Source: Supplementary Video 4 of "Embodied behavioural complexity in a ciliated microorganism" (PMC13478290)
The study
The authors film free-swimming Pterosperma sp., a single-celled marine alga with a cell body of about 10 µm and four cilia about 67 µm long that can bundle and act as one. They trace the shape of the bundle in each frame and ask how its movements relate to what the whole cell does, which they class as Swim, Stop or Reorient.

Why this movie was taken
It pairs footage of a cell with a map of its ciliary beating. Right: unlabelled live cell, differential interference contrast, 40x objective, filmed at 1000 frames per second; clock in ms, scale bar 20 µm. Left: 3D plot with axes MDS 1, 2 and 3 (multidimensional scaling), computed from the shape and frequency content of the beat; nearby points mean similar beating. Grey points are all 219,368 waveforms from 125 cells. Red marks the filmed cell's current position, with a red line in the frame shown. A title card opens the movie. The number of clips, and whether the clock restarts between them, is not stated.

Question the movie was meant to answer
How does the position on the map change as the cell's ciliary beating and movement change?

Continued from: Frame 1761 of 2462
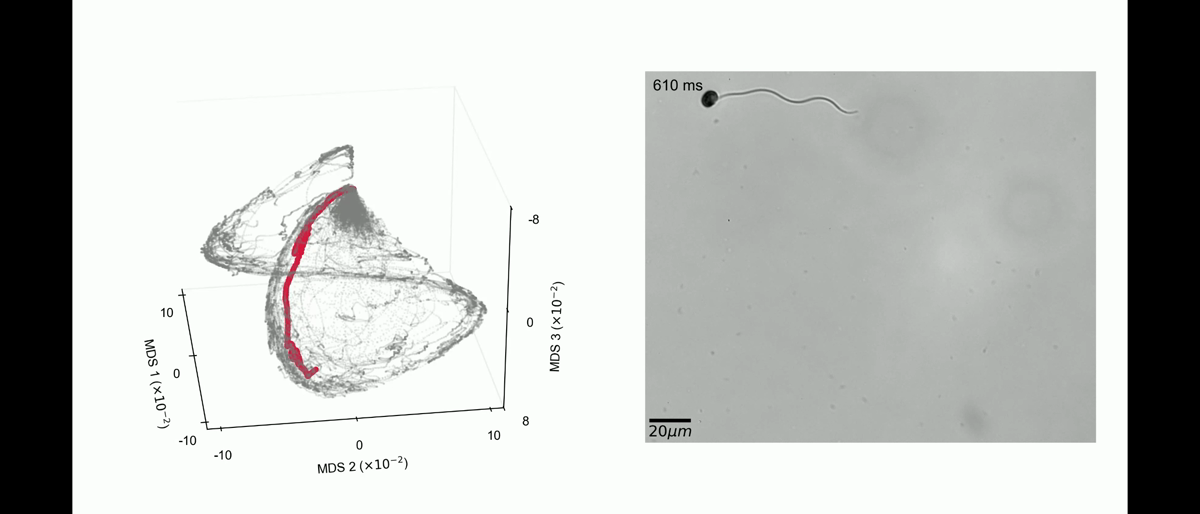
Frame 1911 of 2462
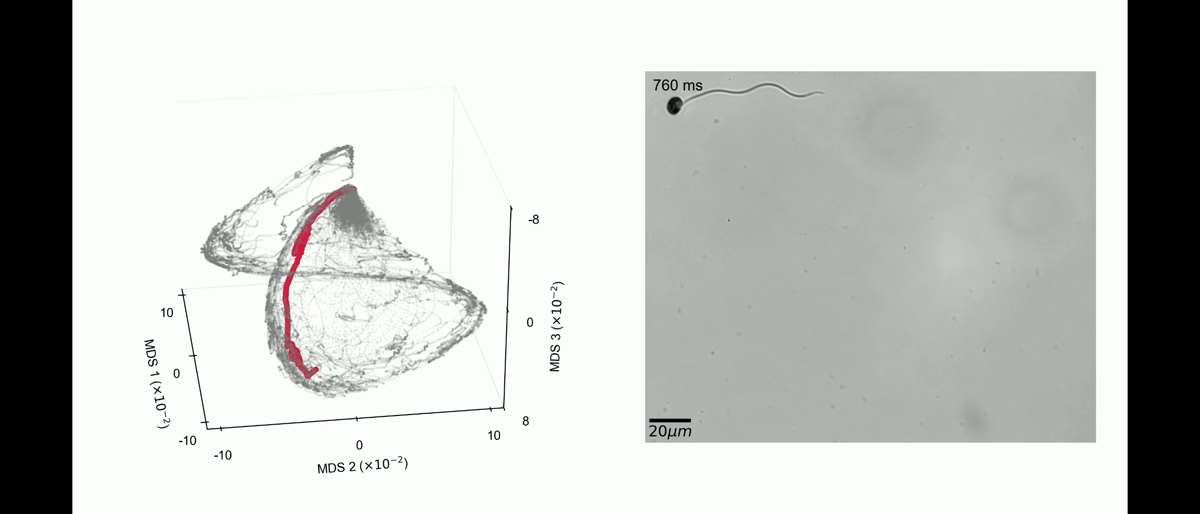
The cell settles into a sustained slow swim, still without a Stop. It travels about 17 µm in 150 ms, body leading, and its speed eases only from roughly 0.12 to 0.11 mm/s, about a fifth of its starting rate.

The bundle keeps several shallow bends and a nearly constant end-to-end span, and the loss of amplitude has levelled off at about 2.4 µm to each side in the outer half. The stretch nearest the body swings much less, under 1 µm, perhaps because dynein-driven bending is weaker there or the base is held more stiffly.

The weak thrust does not come from a slow rhythm: the beat holds at about 150 Hz, nearly twice the starting rate, with a wavelength near 30 µm. Bend crests seem to creep back toward the body only because most of a cycle passes between views; truly tip-to-base waves would tend to drive the cell bundle-first. Each beat moves the cell under 1 µm, so it continues to cycle its dyneins quickly for very little travel.

Its position hardly moves from the knot's apex, supporting this as a held, weakly propelling state.

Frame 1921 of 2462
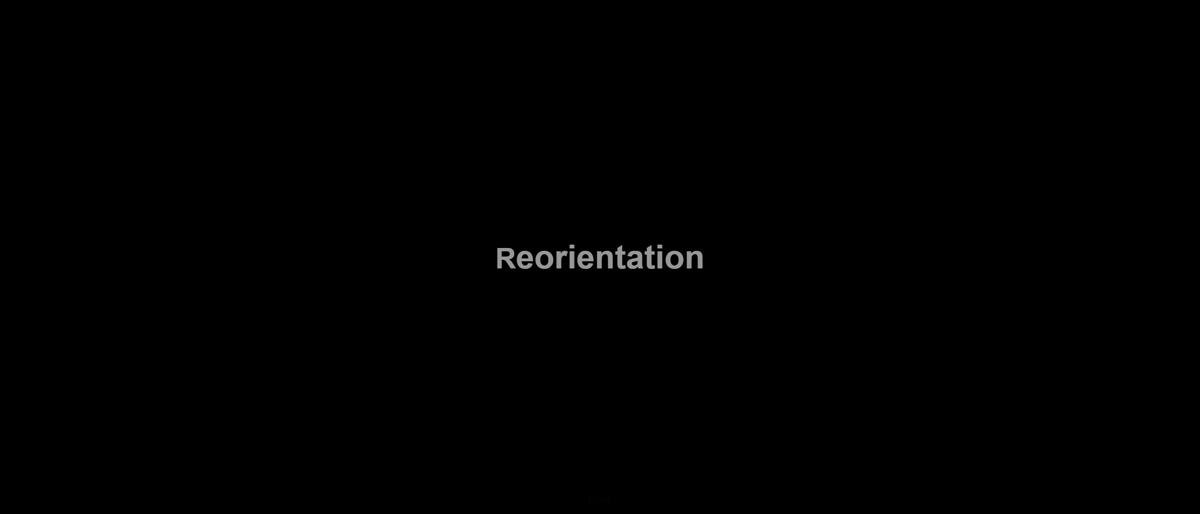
No cell is beating in view now: the second swim ends at 760 ms with the cell still in its weak, bundled beat, and a "Reorientation" title follows. That swim therefore shows modulation down to low thrust but never a Stop, so whether quiescent bundles share the knot remains untested.

The title sets up a different demand on the cilia. With no inertia to carry a turn, a cell must generate torque through an asymmetric beat, such as a bend held to one side, or by splaying its four cilia apart. In other green algae, calcium entry can trigger abrupt waveform changes of this kind, but whether Pterosperma uses it cannot be seen here. Both swimmers already curved gently while propelling themselves, so a distinct Reorient should turn the body more sharply and with little net travel. If it is a separate beat state, the cell's position should leave the paths used in swimming, probably quickly.

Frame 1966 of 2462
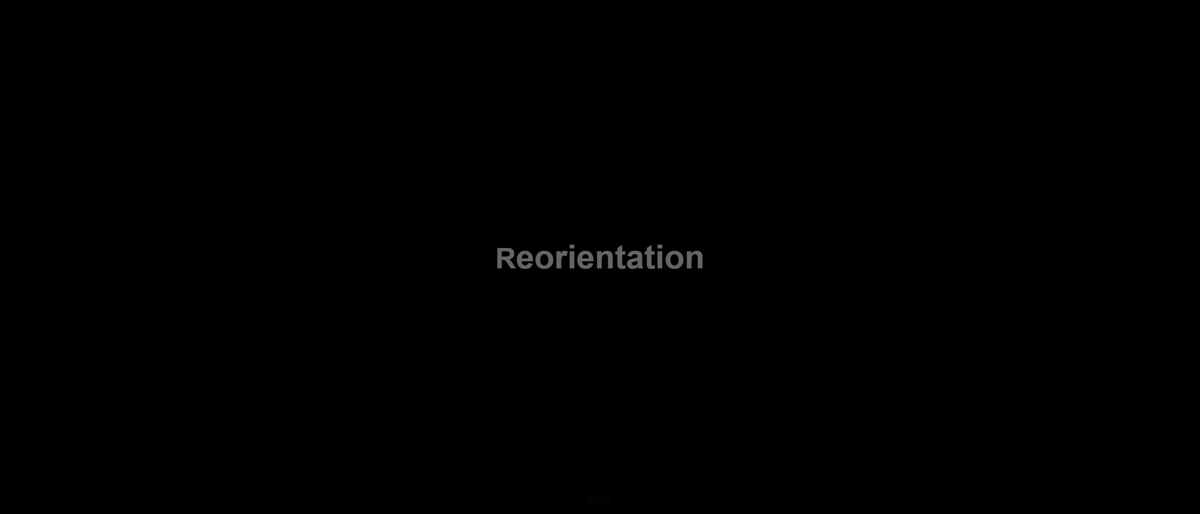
No cell or ciliary bundle is in view during this interval: the "Reorientation" title only brightens and fades again, so nothing new is learned about how Pterosperma turns. Whether its turn depends on an asymmetric bundled beat, a held bend or a splaying of the four cilia remains open, as does whether such a turn leaves the rim and knot paths used by the two swimmers.

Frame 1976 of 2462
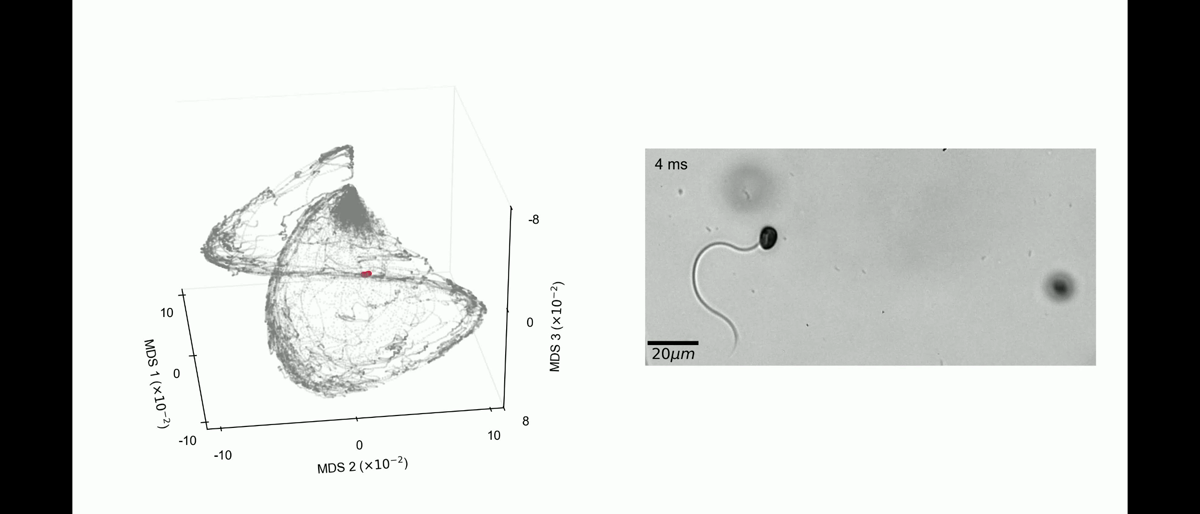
A third recording begins, in a different field and with the clock at 4 ms, and this cell too holds its cilia in one bundle, so any turn will start from the joined state and not from splayed cilia. The bundle runs in focus for about 70 µm, essentially its full length. One large bend dominates its middle, with weaker opposite bends near the body and tip, unlike the three more even bends that opened the second swim. This is probably a long-wavelength, high-amplitude beat, although it could be a bend held to one side, the kind of asymmetry that would twist the body. A single instant cannot tell a passing wave from a held bend.

The beat plots near zero on MDS 2, apparently on a crowded edge and well away from the knot, although depth is ambiguous in this view. It may therefore still be swimming, with the reorientation yet to come.

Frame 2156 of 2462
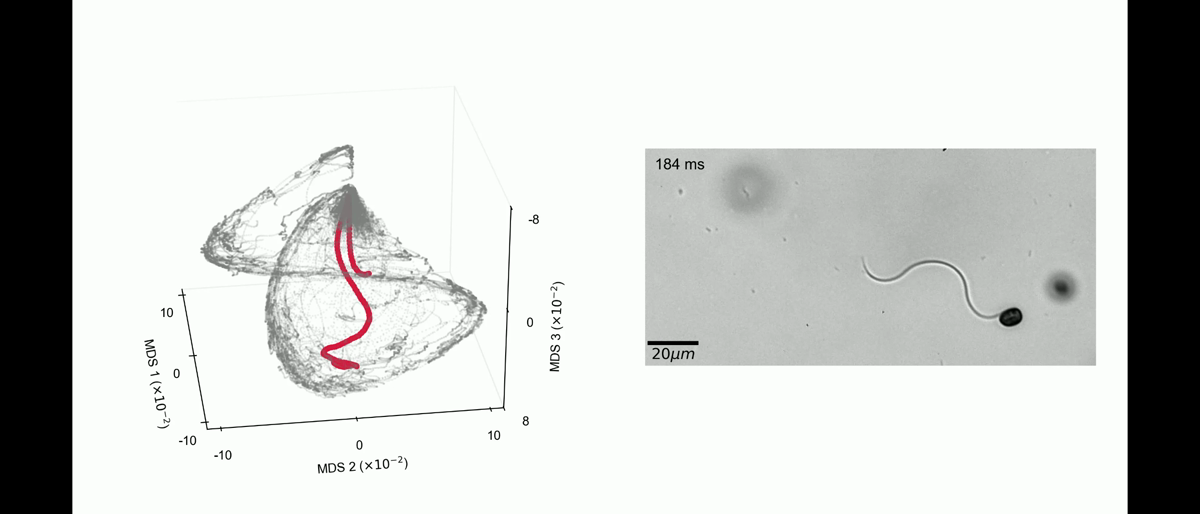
The cell reorients with its four cilia still bundled: one deep bend held near the body swings it round, then travels off along the bundle as swimming resumes about 85° from the earlier course. It advances about 20 µm until 34 ms, with ordinary bends running to the tip. The regular sequence then breaks. By 44 ms a bend has formed beside the body, and it stays there for about 15 ms, longer than a swimming beat, while the near half of the bundle curls through a full U-turn. By 64 ms the body has moved back about 15 µm; the outer half stays nearly straight, probably acting as a drag anchor. Strong one-sided dynein activity near the base could form this hook; calcium may trigger it, but is not reported here.

From about 60 ms the hook moves outward at roughly 2 mm/s and is off the tip by about 84 ms. New alternating bends follow it from the base at about 80 Hz and drive the cell steadily at 0.7 mm/s. The turn therefore looks like one exaggerated, delayed bend, released as a normal travelling wave.

The beat heads for the knot from the start and enters it by about 29 ms, before the hook is visible, perhaps because frequency is estimated over several milliseconds. It leaves by 59 to 64 ms, crosses the sparse interior and slows low on the sheet. So this turn passes through the knot, which also held slow swimming, instead of avoiding swim paths as I predicted; the knot may include loss of regular rhythm as well as weak bending.

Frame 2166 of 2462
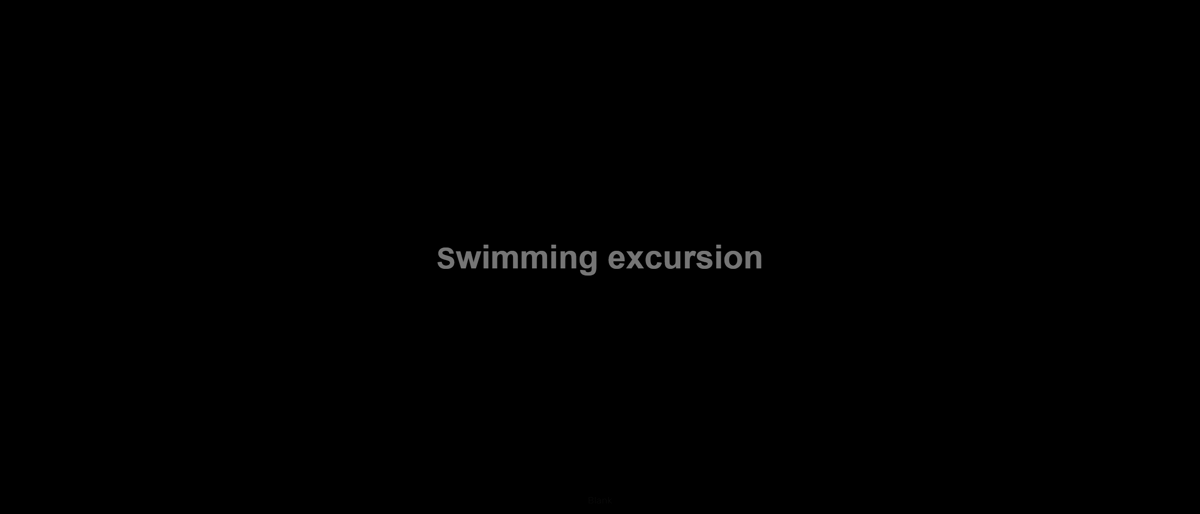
No cell is beating in view now: the third recording ends at 184 ms with the reoriented cell still in its bundled, large-amplitude swimming beat, and a "Swimming excursion" title follows. The cell's new course was therefore kept for about 100 ms after the hook ran off the tip of the bundle, but how long the new beat lasts beyond that is unknown.

"Excursion" suggests a bout of swimming that leaves one state and returns to it, perhaps Stop to Swim to Stop, though the title does not name the starting state. If so, this clip could finally test whether quiescent bundles share the knot with weak swimming. The cell's position should then start there, loop out towards the rims as dynein-driven waves build and thrust begins, and return as they fade. With no inertia, the body should start and halt almost in step with its cilia. Different outward and return paths would suggest that stopping is not simply starting in reverse.

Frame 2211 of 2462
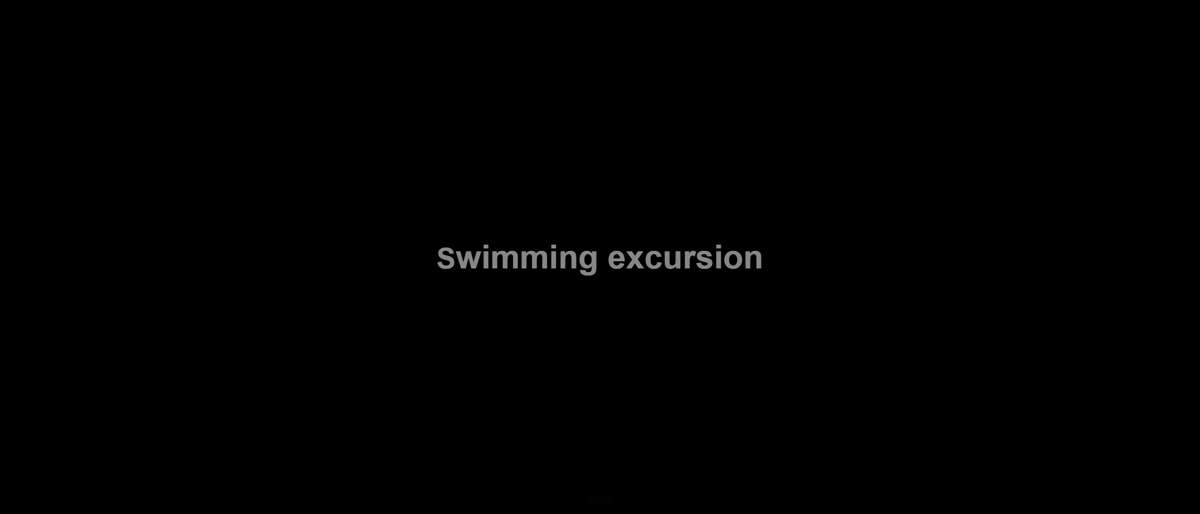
No cell or ciliary bundle is in view during this interval: the "Swimming excursion" title only brightens and fades again, so nothing new is learned about how Pterosperma starts, sustains or ends a bout of swimming. Whether a quiescent bundle shares the knot with weak swimming, and whether a cell returns to its starting beat by the path it left on, both remain untested. All three cells followed so far were already bundled when their clips began and were still swimming when they ended, so a true Stop has yet to be seen.

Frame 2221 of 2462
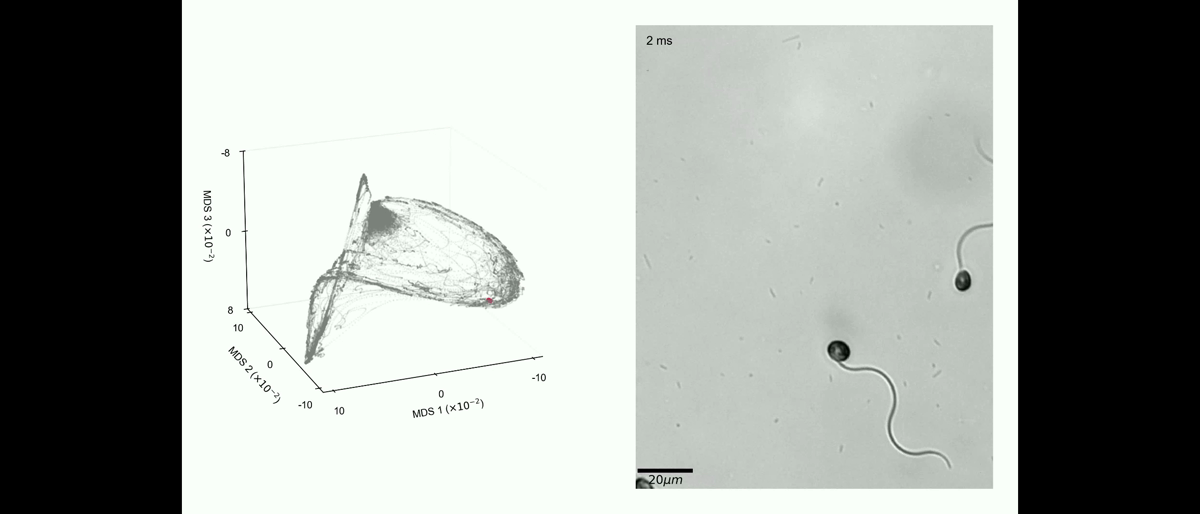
The fourth recording opens in a different field, its clock at 2 ms, with the presumed tracked cell's cilia again joined in one bundle. About three or four alternating bends of good depth run along roughly 70 µm of contour, so nearly the whole bundle is in focus. That shape suits a large-amplitude travelling wave with strong dynein-driven bending, but one instant cannot separate active beating from a bundle at rest in a curved shape.

The beat plots low on the sheet toward the negative MDS 1 end, close to the lower rim and far from the knot. This weakens my guess that the excursion would start from a Stop in the knot. The cell is more likely swimming already, so "excursion" may mean a loop out to other beats and back while it keeps swimming. If so, the map position should return near this point, and thrust may change without ceasing.

A neighbour at the field's edge also carries what looks like a single bundle, curved in one arc where visible.

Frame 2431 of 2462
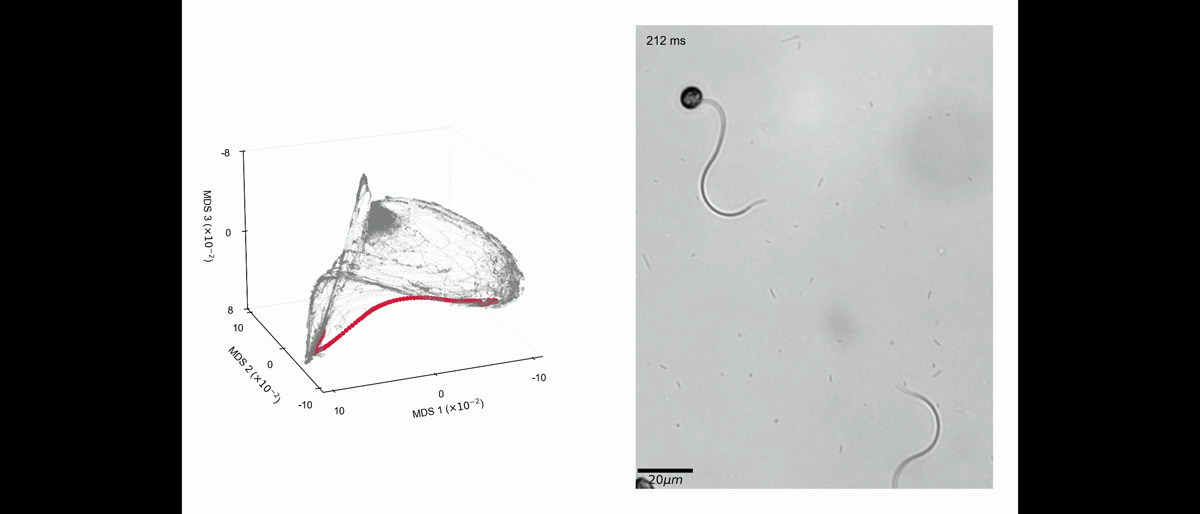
The cell swims throughout but switches abruptly to a broader, much slower beat. It covers about 105 µm in 210 ms, body leading and the bundle joined, while a bundled neighbour swims the other way, ruling out flow.

For about 125 ms base-to-tip waves pass at roughly 80 Hz with a 43 µm wavelength, and speed holds at 0.61 to 0.62 mm/s. The base then hesitates: between about 132 and 142 ms the stretch near the body is almost straight while the last old bends run out to the tip. From about 147 ms deep bends spread from the base at only about 35 Hz, with at least twice the wavelength and about half as much again in amplitude, and the body swings widely from side to side. Speed falls to about 0.34 mm/s, although each beat still carries the cell as far as before. The dynein rhythm has been retimed, not weakened, as if the base had reset before starting a new pattern.

The position stays near its starting rim until about 75 ms, crosses a sparse lower stretch of the map and reaches the far corner at positive MDS 1 by about 150 ms. It leaves before speed or bending visibly changes, perhaps because frequency must be estimated across several milliseconds.

No return has occurred, so my out-and-back reading of "excursion" is unsupported so far. Rapid passage off the crowded rims need not mean Stop or Reorient.

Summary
Pterosperma swims by sending bends from base to tip along four joined cilia. In motile cilia generally, dynein sliding makes such bends, and at this scale thrust lasts only while they travel. The pooled map (frames 306–421) shows a restricted repertoire: a folded sheet with crowded rims and a dense knot.

All four tracked swims began with a single bundle trailing the body, and none included a Stop. The first cell (0–555 ms) slowed from about 0.55 to 0.33 mm/s as its beat fell from 71 to 46 Hz at constant amplitude. The second (0–760 ms) slowed from about 0.48 to 0.11 mm/s as its bends shrank to a third, although its beat quickened from about 85 to 150 Hz; it then held that flat, fast beat. The third (4–184 ms) held a deep hook beside the body at 44–59 ms and moved backward; the hook then ran off the tip by about 84 ms and the cell swam off about 85° from its earlier course at 0.7 mm/s. The fourth (2–212 ms) switched at about 130–147 ms from 80 Hz to deep, long bends at about 35 Hz, and slowed from 0.62 to 0.34 mm/s.

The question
The movie answers it partly. Gradual modulation moves a cell along the crowded rims: the first cell traced much of them as frequency fell (frames 561–1116), and the second reached the knot's apex as amplitude fell and frequency rose (1151–1911). The reorienting cell instead entered the knot by about 29 ms, before its hook was visible, then crossed the sparse interior as it turned and resumed swimming (1976–2156). The fourth crossed sparse space without stopping or turning sharply (2221–2431), and again the map moved before the visible change, perhaps because frequency is estimated over several milliseconds. Position therefore follows how the bundle beats, but does not by itself name the behaviour: the knot held both slow swimming and part of a turn. With four examples and no Stop, regions cannot be assigned generally.

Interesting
The cells slowed in opposite ways. The first and fourth beat less often but travelled at least as far per beat (about 7 to 10 µm); the second beat nearly twice as fast but fell from about 6 to under 1 µm per beat. Dynein switching rate and bend size may therefore be traded against each other. In another movie of this study, a bundle likewise flattened as its frequency climbed to about 200 Hz, then went straight and stopped, so the second cell may have been approaching a Stop. The measurements are firm, the mechanism a guess. Altering ATP, calcium or dynein regulation would test it.

The third cell turned without splaying its cilia: one bend was held near the body, then released as a travelling wave while the outer half stayed nearly straight. A turn may need only a single delayed switch at the base, with the outer bundle resisting motion as an anchor. Calcium imaging, more filmed turns and drag modelling would test it.

In the first clip, filaments lay apart on cells that barely moved, while all four swimmers kept bundles. Another of the study's movies labels a splayed, motionless cell as Stop, but the cell that stopped straight kept its bundle. Splaying may thus follow rest instead of causing it. Confidence is low; filming cells through long stops and restarts would show which comes first.

